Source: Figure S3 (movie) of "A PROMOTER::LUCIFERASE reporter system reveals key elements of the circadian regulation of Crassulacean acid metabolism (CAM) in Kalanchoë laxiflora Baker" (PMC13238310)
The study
The authors made stable transgenic Kalanchoë laxiflora, a plant whose leaves shift from C3-like to full CAM photosynthesis as they mature, in which Kalanchoë gene promoters drive firefly luciferase (LUC+). They image the light given off by detached leaves to follow promoter activity.

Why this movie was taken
It shows the raw imaging of two reporter genotypes side by side: KlCAB2p::LUC+ (left; promoter of a light-harvesting gene) and KlGPT2p::LUC+ (right; promoter of a CAM-associated sugar-phosphate transporter gene). Each side holds multiple replicates of leaf pairs LP1 (youngest) to LP6 (mature); leaves were generally cut in half, keeping the midrib, laid on agar and sprayed with luciferin. Individual leaf pairs are not labelled. Grey level is bioluminescence; brighter means more LUC+ activity. Plants were entrained to 12 h light/12 h dark, then imaged in constant light at 15°C, every 2 h (20 min exposures in darkness) for about 7 days. No clock or scale bar is evident; the strips at the bottom appear to be video-player bars, and exact synchrony of the two sides is not stated.

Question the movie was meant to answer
How does luciferase signal from each promoter vary over time, between leaves and within a leaf?

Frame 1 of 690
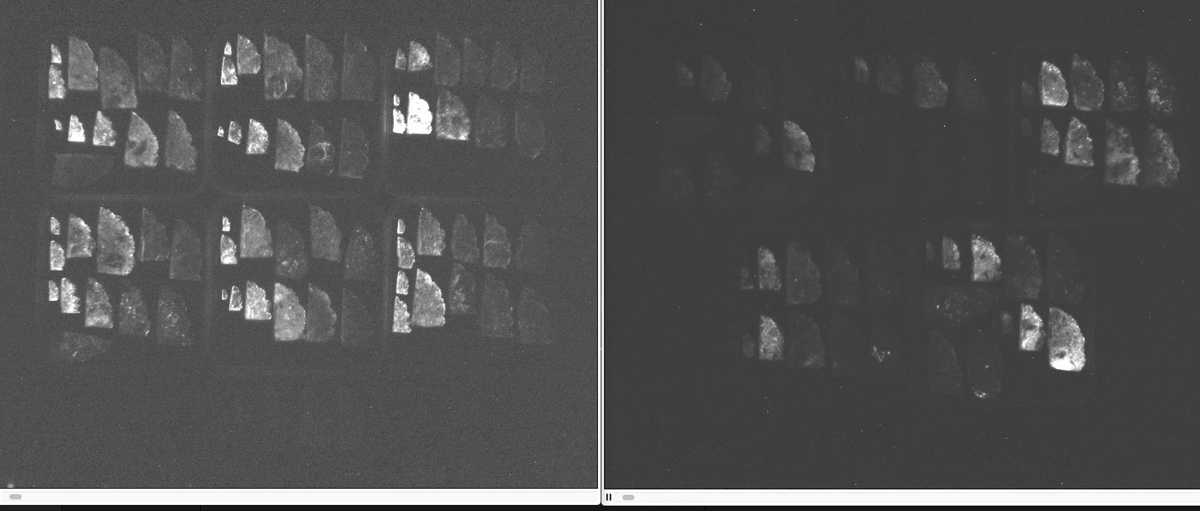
Each leaf half is a living piece of Kalanchoë laxiflora in which a promoter drives firefly luciferase. The enzyme oxidises sprayed luciferin using ATP and oxygen, and because it is inactivated as it works, light output generally follows recent synthesis. KlCAB2 encodes a light-harvesting protein of the photosystem antennae; KlGPT2 a transporter that exchanges sugar phosphates across the plastid envelope, which in CAM probably links nightly starch breakdown to malate production and daytime starch recovery. Constant light and temperature remove outside time cues, so any continuing daily rhythm would have to come from the leaf cells' own circadian clocks.

At the start, the KlCAB2 reporter is most active in the smallest leaves, presumably the youngest pairs, and fades toward the largest, as expected if young mesophyll is still building its antennae. KlGPT2 leaves differ more: several small to mid-sized halves glow strongly, many are nearly dark, and one group stays bright even in larger leaves, perhaps reflecting leaf age, transgenic line or phase. Expression also looks uneven within leaves, with speckles, brighter margins and a few glowing vein-like tracks; uneven luciferin uptake or cut-edge access could contribute. One frame cannot show rhythm, and brightness may not be comparable between the two genotypes.

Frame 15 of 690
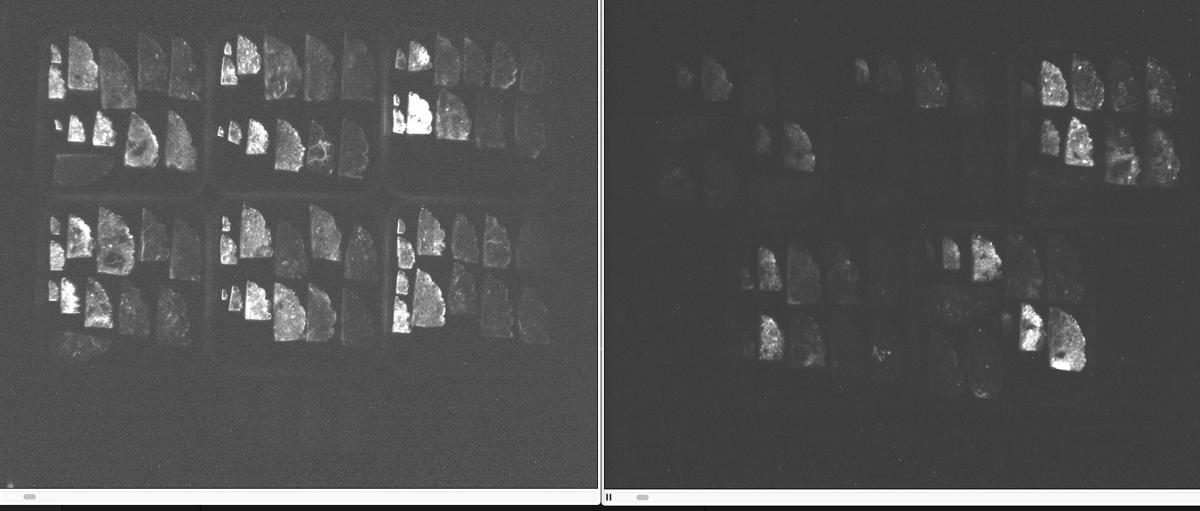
Most KlCAB2 leaves are raising their light output, and leaf age sets the direction: the very smallest halves already lose light, the next size gains slightly, and mid-sized halves rise by about a third, mostly in the later of two new exposures. Even many of the largest, dim halves gain about a tenth. A branching vein network stands out more strongly in an otherwise dim leaf. Cells along those veins may drive the promoter harder, or the veins may carry luciferin in from the cut edge.

Many KlGPT2 leaves dip slightly first and then brighten, and several mid-sized halves end well above their starting level, one at about double. The smallest halves only fall. One large, initially bright half dims over most of its blade while a patch near its cut base stays brightest, and a previously bright isolated half stays dimmer. The first dip could be luciferase made before spraying being used up; the rise suggests renewed synthesis, perhaps clock-driven. Uneven substrate supply or wounding could also contribute, and one rise is not yet a rhythm.

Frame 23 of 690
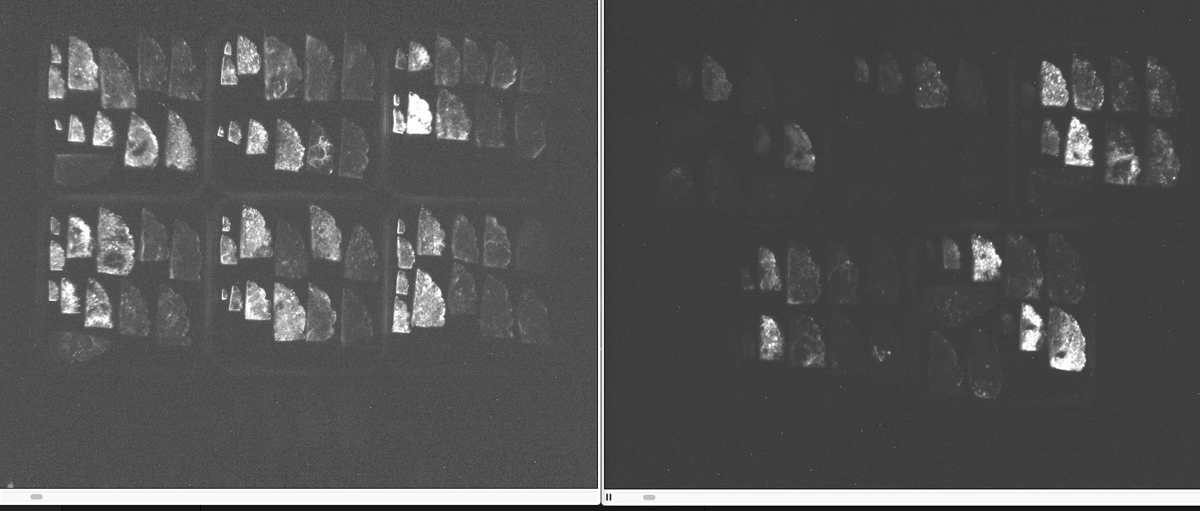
KlGPT2 promoter activity is probably rising in the leaves that already express it: several mid-sized halves brighten across their blades by a fifth to a half, and the large half that had retreated to its cut base glows again toward its tip. This strengthens the case for renewed luciferase synthesis after the early dip. Neighbouring small, presumably younger halves instead lose about a fifth to a third, so leaf age may set the level or timing of this CAM-associated gene, though uneven luciferin uptake remains possible.

The KlCAB2 leaves are diverging too: the smallest halves fade while most mid-sized and many larger ones brighten. Cells in young leaves may be passing a peak earlier, or using up substrate or luciferase sooner; a full cycle is needed to tell.

Each genotype changes in a single step, consistent with one new exposure, probably about 2 h.

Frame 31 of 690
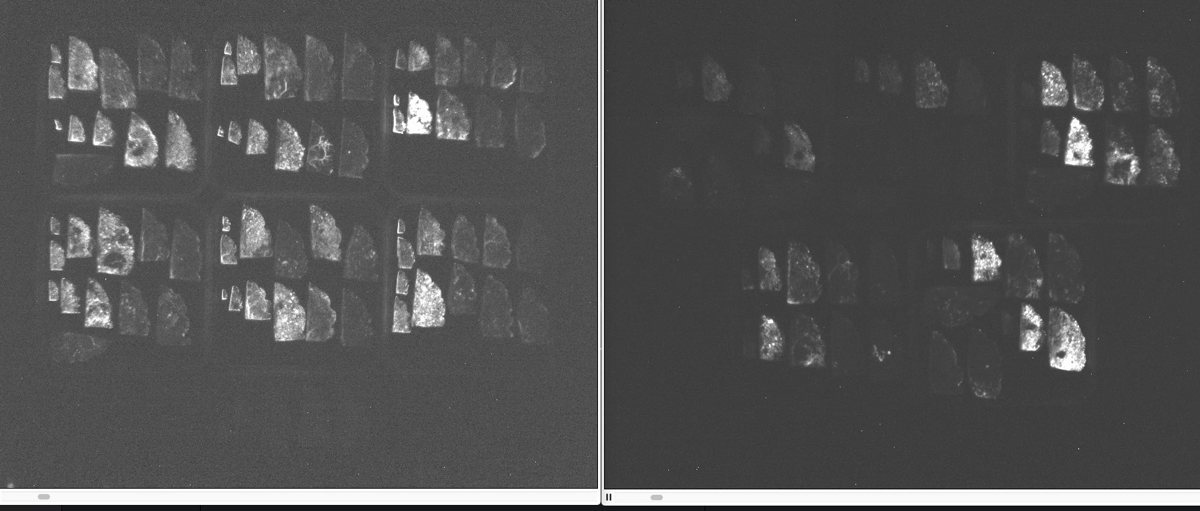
The youngest KlCAB2 leaves are still losing luciferase output faster than they replace it, and mid-sized halves that glowed strongly now join the decline with a loss of about a fifth, while several larger halves hold nearly steady. This second successive fall favours a real downswing, with young leaves perhaps passing a clock-driven peak first; CAB promoters in other plants typically peak in the day phase. Luciferin or luciferase running down sooner in small leaves would look similar until the signal rises again. In one otherwise dim larger half, vein tracks still stand out, as if vein-associated cells keep expressing or receiving substrate better than the surrounding mesophyll.

KlGPT2 leaves split by size in the same way: most small and small-to-mid-sized halves, including bright ones, lose about 15-40% of their light, while most larger halves hold or gain up to about a fifth, in some places in patches or along the margin. This fits later promoter activity in older tissue, but still covers less than a cycle. Because leaves move in opposite directions, a uniform shift in camera sensitivity cannot explain it.

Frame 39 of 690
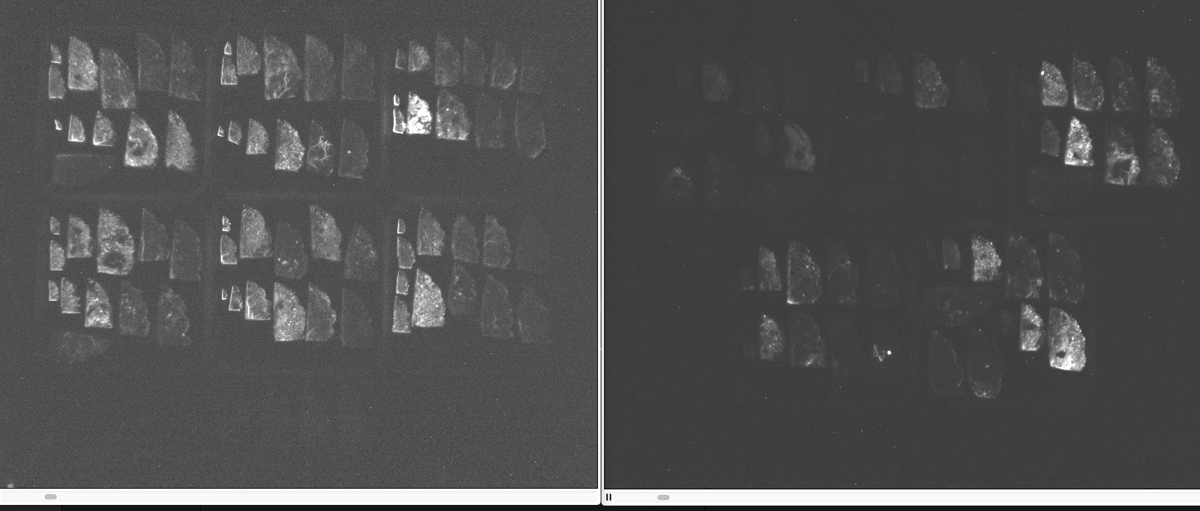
The leaves with the strongest KlGPT2 reporter activity are now losing light output. Bright small and mid-sized halves drop by about a quarter to a half within one new exposure, and the large half that had re-lit toward its tip fades there again while tissue around its cut base stays bright. New luciferase is probably being made more slowly than it is inactivated, as expected if the promoter has passed a peak. Most larger halves lose less, and one nearly holds steady with its margin and cut edge standing out, which agrees with the earlier suggestion that activity runs later in older tissue. A clock-driven trough and substrate depletion both remain possible until the leaves brighten again.

KlCAB2 output now slips in nearly every leaf, most in mid-sized halves, which lose about a quarter, and less in the largest. The very smallest lose under a tenth, perhaps because young cells fell first and are nearing their trough.

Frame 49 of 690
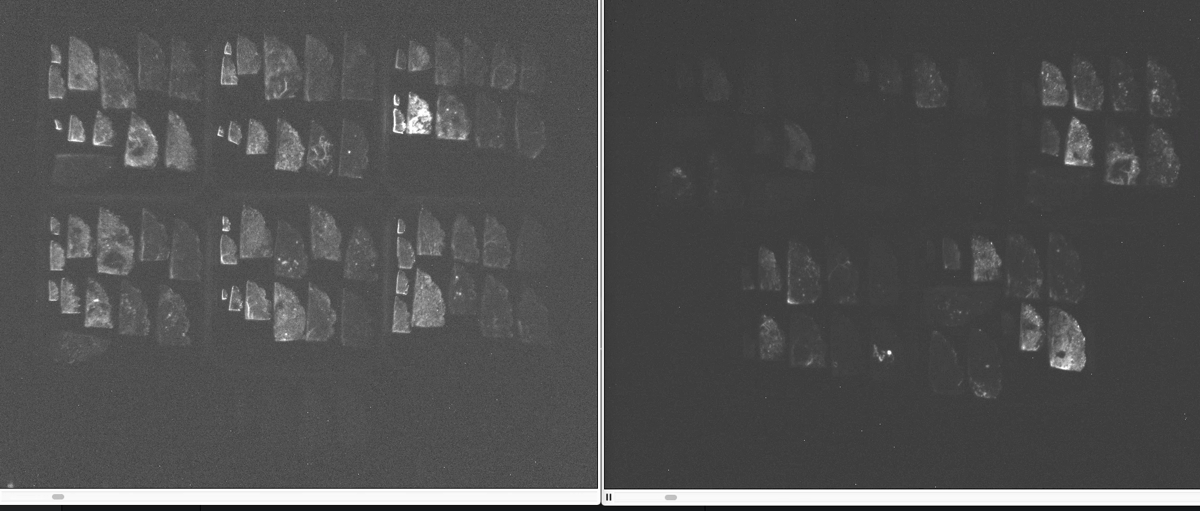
KlCAB2 promoter activity is probably still heading into its trough in mid-sized and larger leaves. Several that glowed strongly dim across the blade, and the patchy brightest half loses intensity too. The smallest halves lose only about 6-8%, consistent with young cells having fallen first and now nearing their minimum.

The KlCAB2 signal in the veins is redistributing as it fades. In one otherwise dim leaf, the branches nearer the tip lose about a quarter of their light while the part nearer the base nearly holds and a short inner arc stands out; in another, a branched track shrinks to a shorter segment toward the base. Vein-associated cells may therefore differ in clock phase along the network; in Arabidopsis cotyledons, waves of clock gene expression run from tip to base (PMC6695092). Shifting luciferin delivery through the veins could look the same.

KlGPT2 leaves continue their decline: most bright halves dim by about a fifth to a third, cut-base tissue in the large half persists, and one small focus in a nearly dark leaf brightens by a third, against the trend. Some of the smallest halves have stopped falling. No rebound yet separates a clock-driven trough from substrate loss.

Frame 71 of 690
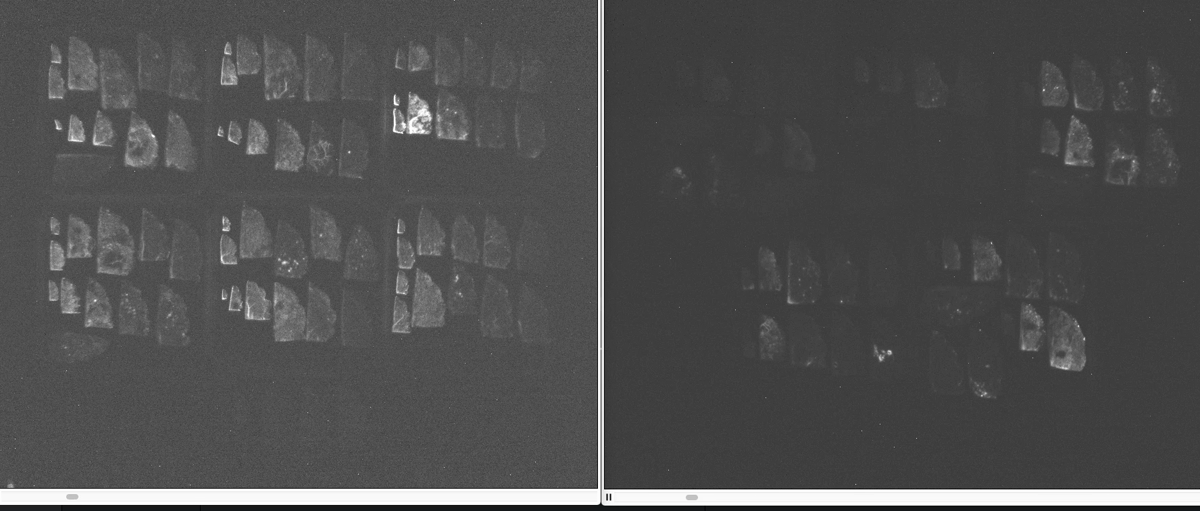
KlGPT2 promoter activity keeps falling in mid-sized and large leaves, now over several successive exposures, so the strongest leaves are probably making too little luciferase to replace what is inactivated. The large bright half and many mid-sized halves lose about a quarter to almost half of their remaining light across the blade, and several weak halves sink close to background. Several small halves have instead levelled off, so young cells seem to be at their minimum while older ones are still falling. Tissue along cut bases and margins, and the vein-like basal region of one large half, outlasts the surrounding mesophyll. If exposures are about 2 h apart, the mid-sized and large leaves have been falling for roughly 10 to 12 h. A circadian downswing could last that long, but luciferin loss would also fit, with easier substrate access preserving the cut edges.

KlCAB2 activity drops further in many mid-sized and larger halves, whereas most of the second-smallest hold nearly steady, again pointing to an earlier minimum in young cells. The vein network that had seemed to shift toward the base now fades along its whole length, so a travelling wave along the veins remains unproven.

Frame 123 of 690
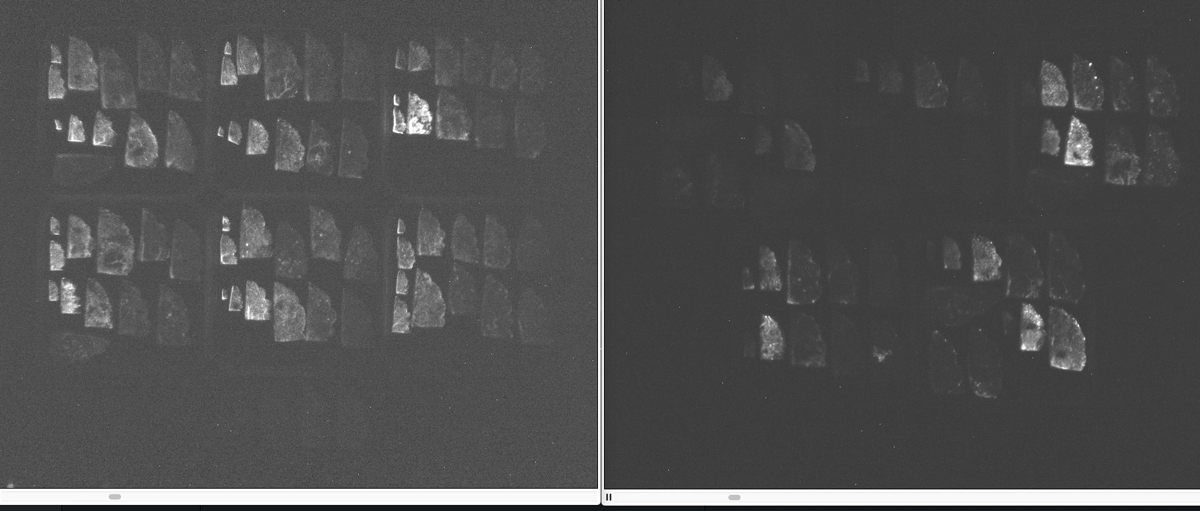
KlGPT2 promoter activity has turned upward, so leaf cells are again making luciferase faster than it is inactivated. Small and mid-sized halves reach a minimum early in the interval, then climb over four or five exposures to two or three times that level, mainly across the blade mesophyll. If exposures are 2 h apart, this second rise comes roughly a day after the first, which favours a circadian trough over luciferin depletion as the main cause of the earlier decline. The isolated half recovers too. The largest bright half reaches its minimum later and is only beginning to climb. One return does not yet establish a rhythm.

Not all tissue joins in: the small glowing focus fades by almost half, and the vein-like basal region of one large half blurs into its surroundings. These sites may reflect wounding or local substrate supply that is waning, or follow a different phase.

KlCAB2 output also recovers, by about a third in small and many mid-sized halves, while the larger ones reach their minimum several hours later and have barely begun to rise. Leaf age therefore seems to set the time of the trough. Bright speckles in one larger leaf fade.

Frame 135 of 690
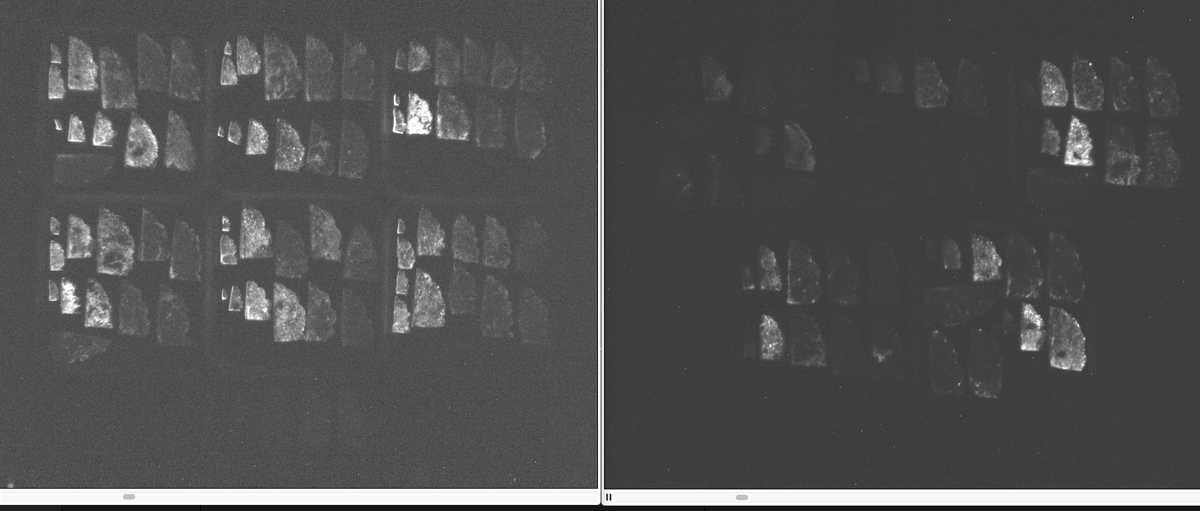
KlCAB2 promoter activity is now climbing in older tissue. Mid-sized and larger halves brighten across the blade by about 40-50%, and even the largest by about a fifth, while the smallest hold. Young leaves fell first and reached their minimum first, so this order probably reflects an age-dependent difference in clock phase. Slower luciferase accumulation in older cells could contribute.

Within leaves, the mesophyll is catching up with the veins. One branched track blurs as the surrounding blade brightens, another vein network changes little, and a fork inside a dark central patch persists. Vein-associated cells may be leading the mesophyll, but changing substrate delivery remains possible.

KlGPT2 leaves follow the same order: some small halves already lose up to about a fifth, bright mid-sized halves sit near a crest, and the largest bright half still gains about 30%. The small leaves are probably passing a peak that the large ones have yet to reach; a later fall would confirm it.

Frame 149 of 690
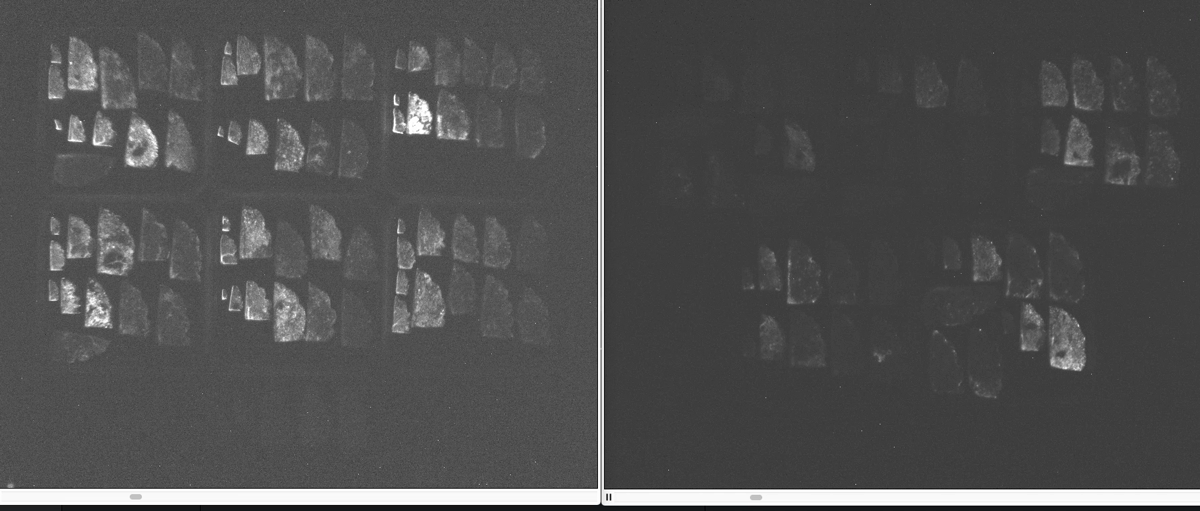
KlGPT2 promoter activity in small and mid-sized leaves has passed its second peak, and luciferase is again being lost faster than it is made. The bright mid-sized halves lose about half to 70% of their light within two exposures, with the mesophyll falling fairly evenly across the blade while some margins and cut bases stay relatively bright. At about 2 h per exposure, this peak comes roughly a day after the first. A rise, fall, rise and second fall in constant conditions is good evidence for a circadian rhythm, and substrate loss alone would not explain it.

The largest bright half does not follow: it gains about a tenth, and other large halves hold near a crest. Older cells therefore seem to peak later, in keeping with the idea of later activity in older tissue, although line and substrate differences remain possible.

KlCAB2 leaves are splitting in the same way. The smallest three sizes are mostly falling, by about 10-25%, while many larger halves still gain a little, including the blade around a persistently dark central patch. Young cells are leading the downswing again.

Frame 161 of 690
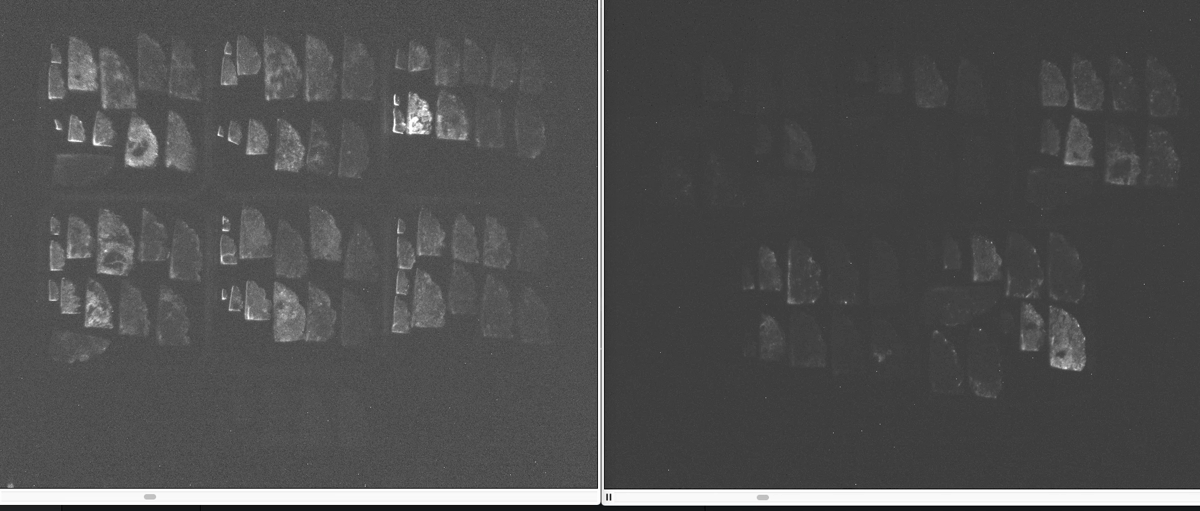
KlCAB2 promoter activity is now past its second peak in many young and mid-sized leaves, which are losing luciferase faster than they replace it. Several speckled or patchy halves dim early in the interval and keep falling, while the half with the dark central patch holds longer and fades mainly at the end. The return from trough to peak to decline, roughly a day or somewhat more after the first fall, supports a circadian rhythm here too, though two peaks cannot give a reliable period. Larger halves change little, in keeping with a later phase or weaker rhythm in older cells.

Within falling leaves, cut edges and the fork in the dark patch outlast the mesophyll, so vein-associated cells are not clearly leading this downswing; easier substrate access could sustain them.

KlGPT2 leaves continue a modest decline. The largest bright half now eases slightly, consistent with a later peak, while small foci stand out along some margins, perhaps reflecting local wounding or uptake.

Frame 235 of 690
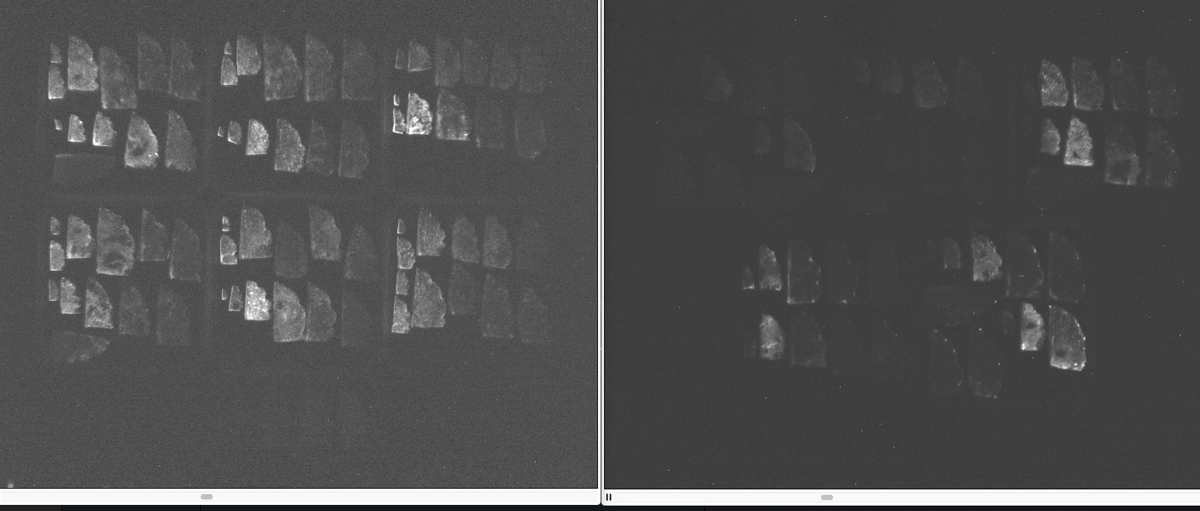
KlGPT2 promoter activity is beginning a third rise, so mesophyll cells are again making luciferase faster than it is lost. The smaller and mid-sized halves sink to a trough, turn upward late in the interval, then climb to about two to three times their minimum across their blades. At about 2 h per exposure, this upturn comes roughly a day after the last, strengthening the case for a free-running circadian rhythm. The largest bright half and other larger halves reach their trough later and have so far regained at most about 40%, so their blades still look dim while margins and small foci persist. This shallower, later upturn favours a lag in older cells, though damping or declining substrate may also lower it.

KlCAB2 also passes through a trough and recovers, mainly in smaller halves. One young half becomes brightly speckled across its blade, while larger halves bottom out several hours later and have regained only a little. This again fits young cells leading. The fork in the dark patch outlasts the surrounding decline but is now faint, so its persistence was temporary; waning vein expression or luciferin supply could explain this.

